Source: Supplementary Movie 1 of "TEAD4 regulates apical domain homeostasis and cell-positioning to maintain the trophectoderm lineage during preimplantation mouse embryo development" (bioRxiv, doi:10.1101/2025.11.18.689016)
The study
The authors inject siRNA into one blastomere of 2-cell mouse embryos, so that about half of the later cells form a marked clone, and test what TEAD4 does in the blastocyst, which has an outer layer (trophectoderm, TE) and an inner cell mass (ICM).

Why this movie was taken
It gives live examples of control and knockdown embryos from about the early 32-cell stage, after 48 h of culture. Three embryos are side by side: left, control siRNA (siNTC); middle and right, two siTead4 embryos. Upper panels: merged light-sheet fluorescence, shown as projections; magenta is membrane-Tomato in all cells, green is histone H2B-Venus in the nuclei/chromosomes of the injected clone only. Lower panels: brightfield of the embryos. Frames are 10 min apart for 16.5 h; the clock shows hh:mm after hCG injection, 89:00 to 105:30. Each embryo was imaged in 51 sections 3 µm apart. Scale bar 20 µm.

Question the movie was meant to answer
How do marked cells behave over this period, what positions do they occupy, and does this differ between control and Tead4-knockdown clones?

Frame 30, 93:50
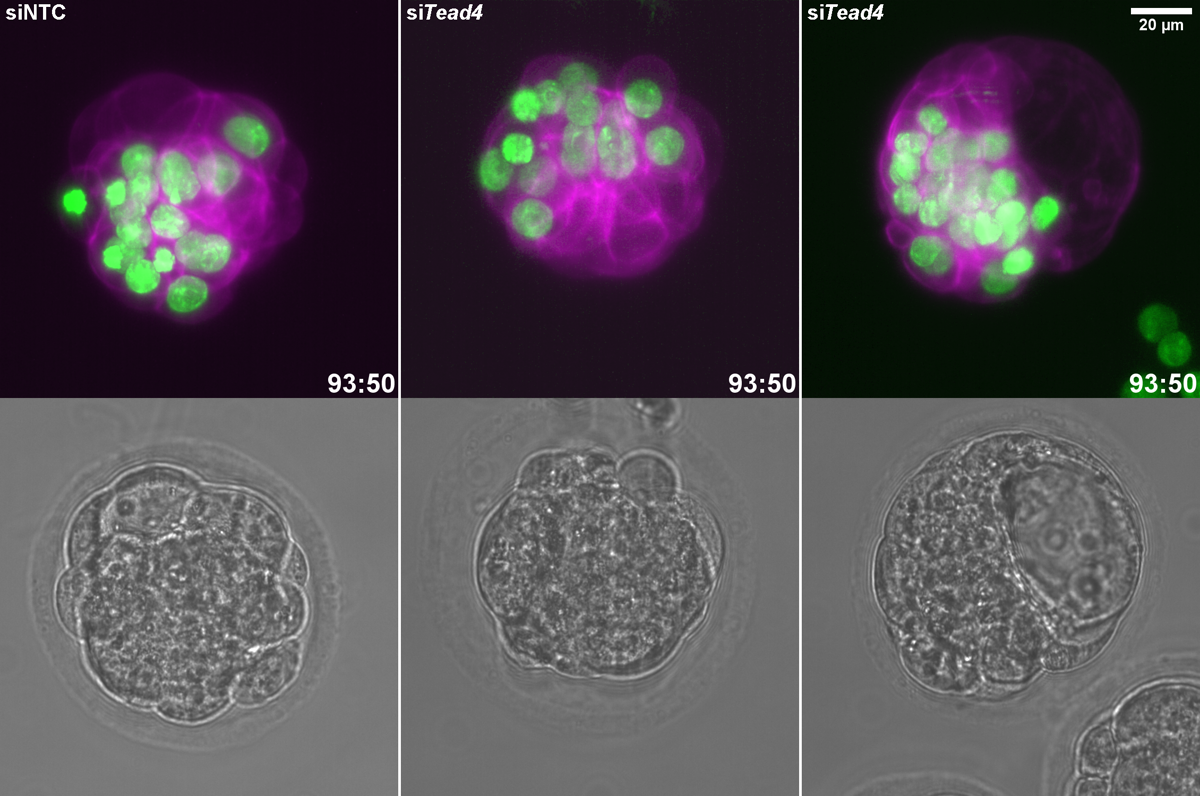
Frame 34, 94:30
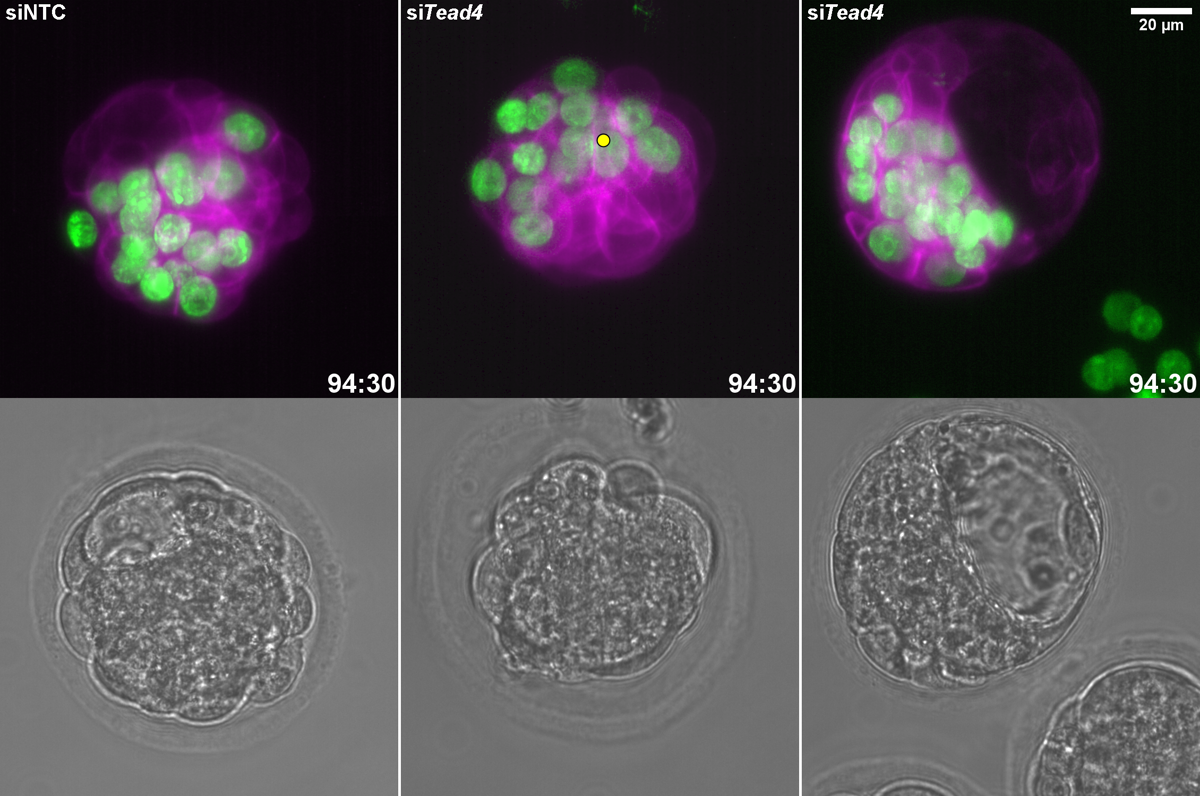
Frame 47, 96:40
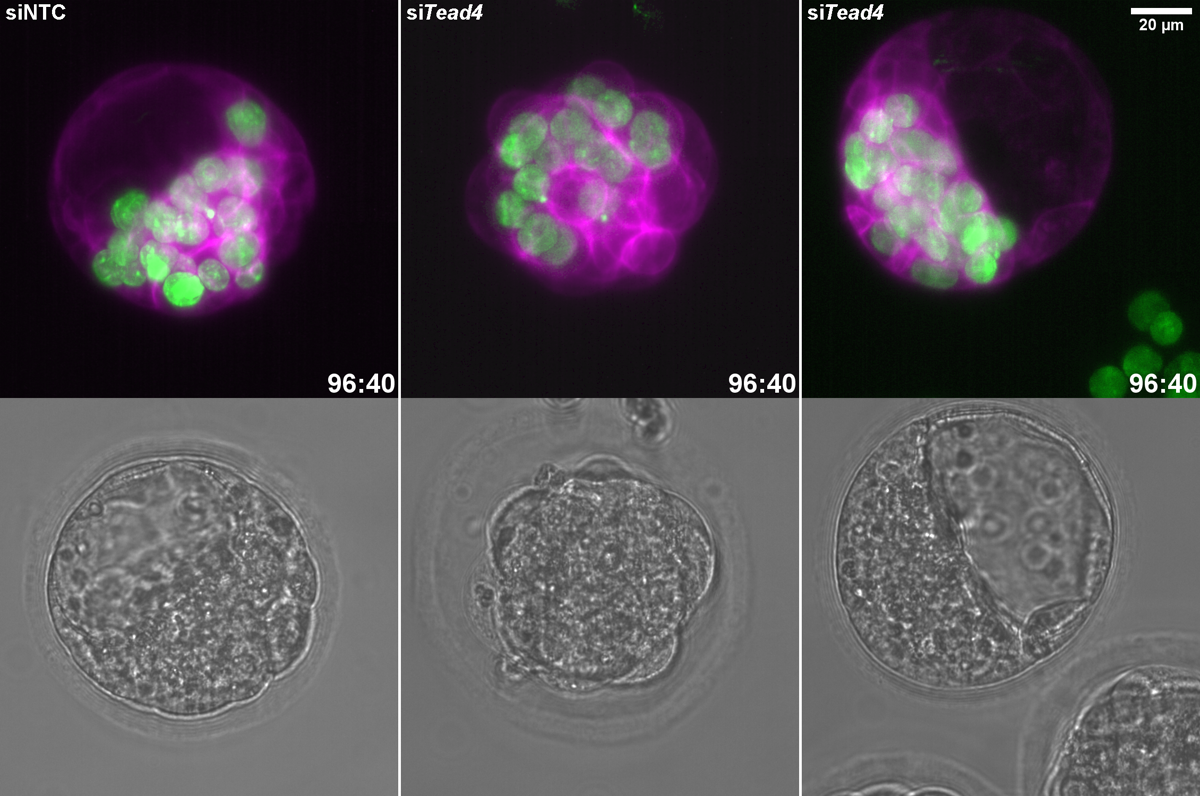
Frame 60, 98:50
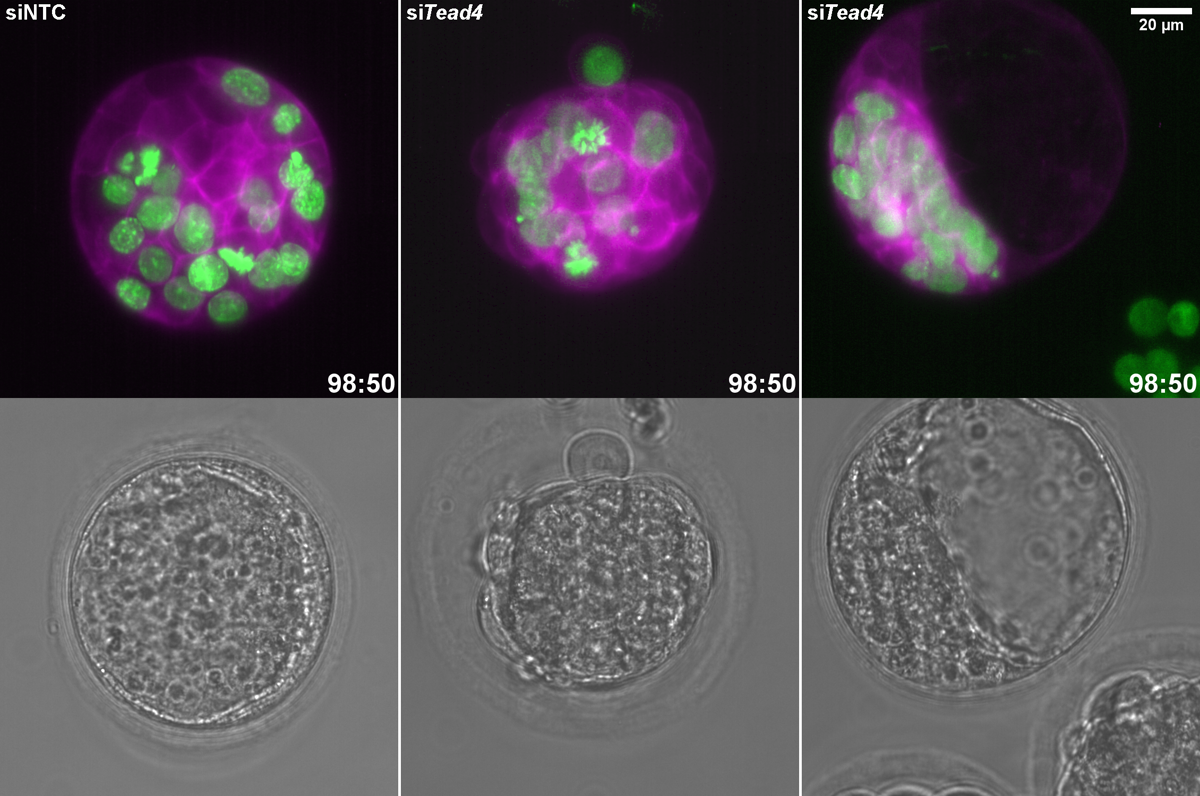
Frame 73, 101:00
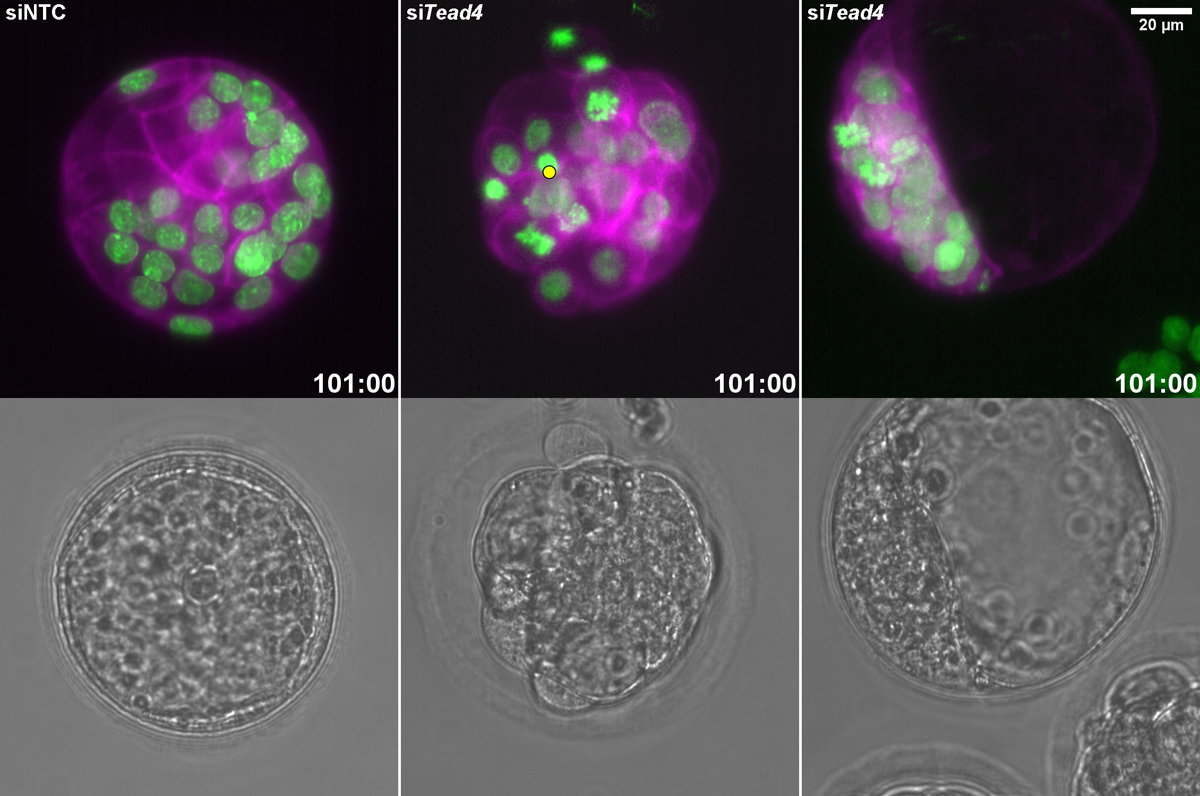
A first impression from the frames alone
A living knockdown cell is expelled outward, its nucleus passing through a narrow neck. Seen: a clear dome rounds up after 97:40, the nucleus pinches like an hourglass between 98:10 and 98:40, and it is round again outside by 98:50. The expected route for cells failing as trophectoderm is inward, to the ICM. Inference: outward loss may be an alternative fate when adhesion or cortical tension fails, or neighbours may squeeze the cell out. Squeezing through an injection hole in the zona, or a large bleb taking in the nucleus, would look similar.

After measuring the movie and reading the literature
A marked embryo cell exits outward and divides
In one of two Tead4-knockdown mouse embryos filmed, a single living outer cell moved its nucleus through a narrow waist into a surface bulge, ended up sitting on the outside of the embryo, and about two hours later divided there into two daughters that stayed outside.

This is one cell in one of two knockdown embryos, with none in the single control. Three tests that a wider claim needs cannot be run here: the 3D stacks, junction and myosin imaging, and outward-loss counts across the paper's 16 control and 6 knockdown embryos. Cause and mechanism are therefore untested.

Outer blastocyst cells that lose TEAD4 are reported to move inward. The first reader noticed one that seems to go outward, and the observation holds. A dome without a nucleus stands on the surface by 97:10-97:30. Between 98:00 and 98:50 a marked nucleus moves from about 10 um inside the bright membrane edge to about 3 um outside. At 98:40 it is an hourglass: outer lobe 13 um, waist 5.6 um, remnant 6.6 um. By 98:50 it is round. Neighbouring nuclei do not follow, and only frame 54 has altered display levels. The cell then condenses its chromosomes at about 100:00, separates them at 101:00 and leaves two interphase nuclei outside to the end. It was alive.

The best description is live apical extrusion through the cell's own bleb, inside the zona, whose ring is visible beyond the dome except where debris hides its top. Several results argue for caution. Tentative back-tracking shows the nucleus high in a bulging cell hours earlier, then sinking, and within 3 um of the edge at 95:30 without leaving. Area and Venus fall 18-19% during exit. An automated outside-nucleus count fires transiently in the control and earlier in this embryo, and misses the daughters briefly. The cell was probably always exposed; a tether is possible; a neighbour entering mitosis beneath might have pushed.

The passages and live-imaging figures I opened describe only inward routes, yet the data contain this cell. Fig. SM1 shows both daughters outside. Embryo 3 has 6 outer and 20 inner cells, the middle panel's label, and its tree has an outer lineage dividing at about frame 73 into two outer cells. The match is by timing, not label. If right, two of six 'trophectoderm' cells lie outside the epithelium. That would not weaken the inward-allocation claim.

Live apical extrusion is known: zebrafish vSrc cells pinch apicobasally and the nucleated part leaves. The published version only suggests a link between blebbing and extrusion. What is new is a single mouse blastocyst example.

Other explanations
1) A persistently bulging outer cell whose nucleus moved into a large bleb while the cell stayed joined to the embryo. About 25%. For: earlier in-and-out nuclear movement in the back-track, transient outside counts in this embryo and in the control, and a tree that scores the cell as outer throughout. Against: the base narrows until the cell is a near-complete sphere, and both daughters stay perched outside for 4.5 h.
2) Escape through an injection hole in the zona. Under 5%. The zona ring lies outside the dome; caveat, its top arc is partly obscured.
3) Rotation or projection illusion. Under 3%. The nucleus deforms into an hourglass while neighbours stay in place.
4) Dead-cell extrusion. Under 3%. A bipolar mitosis follows, with two interphase daughters.
5) The paper's type I division. Excluded for the exit itself: it happens in interphase about two hours before division, and both daughters stay outside. The authors' yellow dots at frames 72-75 mark another cell.
The driver is a separate, untested question: cell-autonomous constriction, or pushing by neighbours, one of which rounds and enters mitosis just beneath at 98:30.

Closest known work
Nearest opened: PMC6224566 (passages opened; vSrc cells in the early zebrafish embryo). Same: live cells pinch apicobasally and the larger apical part, with the nucleus, leaves outward around G2/M. Differs: species, oncogenic trigger, a demonstrated Anillin ring; here no ring or trigger is shown.
PMC13641924 (passages opened; published version of the source). Same embryos; apical abscission, where the bleb is shed and the nucleus goes in. Here the nucleus goes out with the bleb. Extrusion appears only as a possible link.
PMC8096435 (passages opened; mouse Myh9/Myh10 mutants): no cell extrusion in the passages read.
Abstracts only: PMC5575028 (excluded cells from human blastocysts), PMC7813684 (fragments and extruded cells in the perivitelline space of bovine blastocysts), PMC8085119 (apoptotic cells in mouse blastocysts removed by neighbours).
Left as new: one filmed mouse blastocyst cell whose interphase nucleus passes outward through a waist into a bleb, and which then divides outside.

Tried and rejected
Hough circle for the dome locked onto debris in most frames; discarded. First dome-height measurement hit the crop edge; discarded. Membrane-circle fit reached its score cap, so only a rough diameter is used. Segmentation before 98:30 merges neighbours, so conservation across the exit is unmeasured. The outside-nucleus counter gives false hits and gaps, so it is supporting evidence only. Other candidates: bulging marked cells of the right embryo at 89:00 later lie within its smooth outline, so bulging alone does not mean loss; a second marked nucleus in the middle embryo bulges at the top around 94:30-95:30 and later lies deeper (not tracked); the small sphere outside siNTC at about 103:20-104:00 is vesicle-sized in brightfield, and no nucleus was counted outside then.

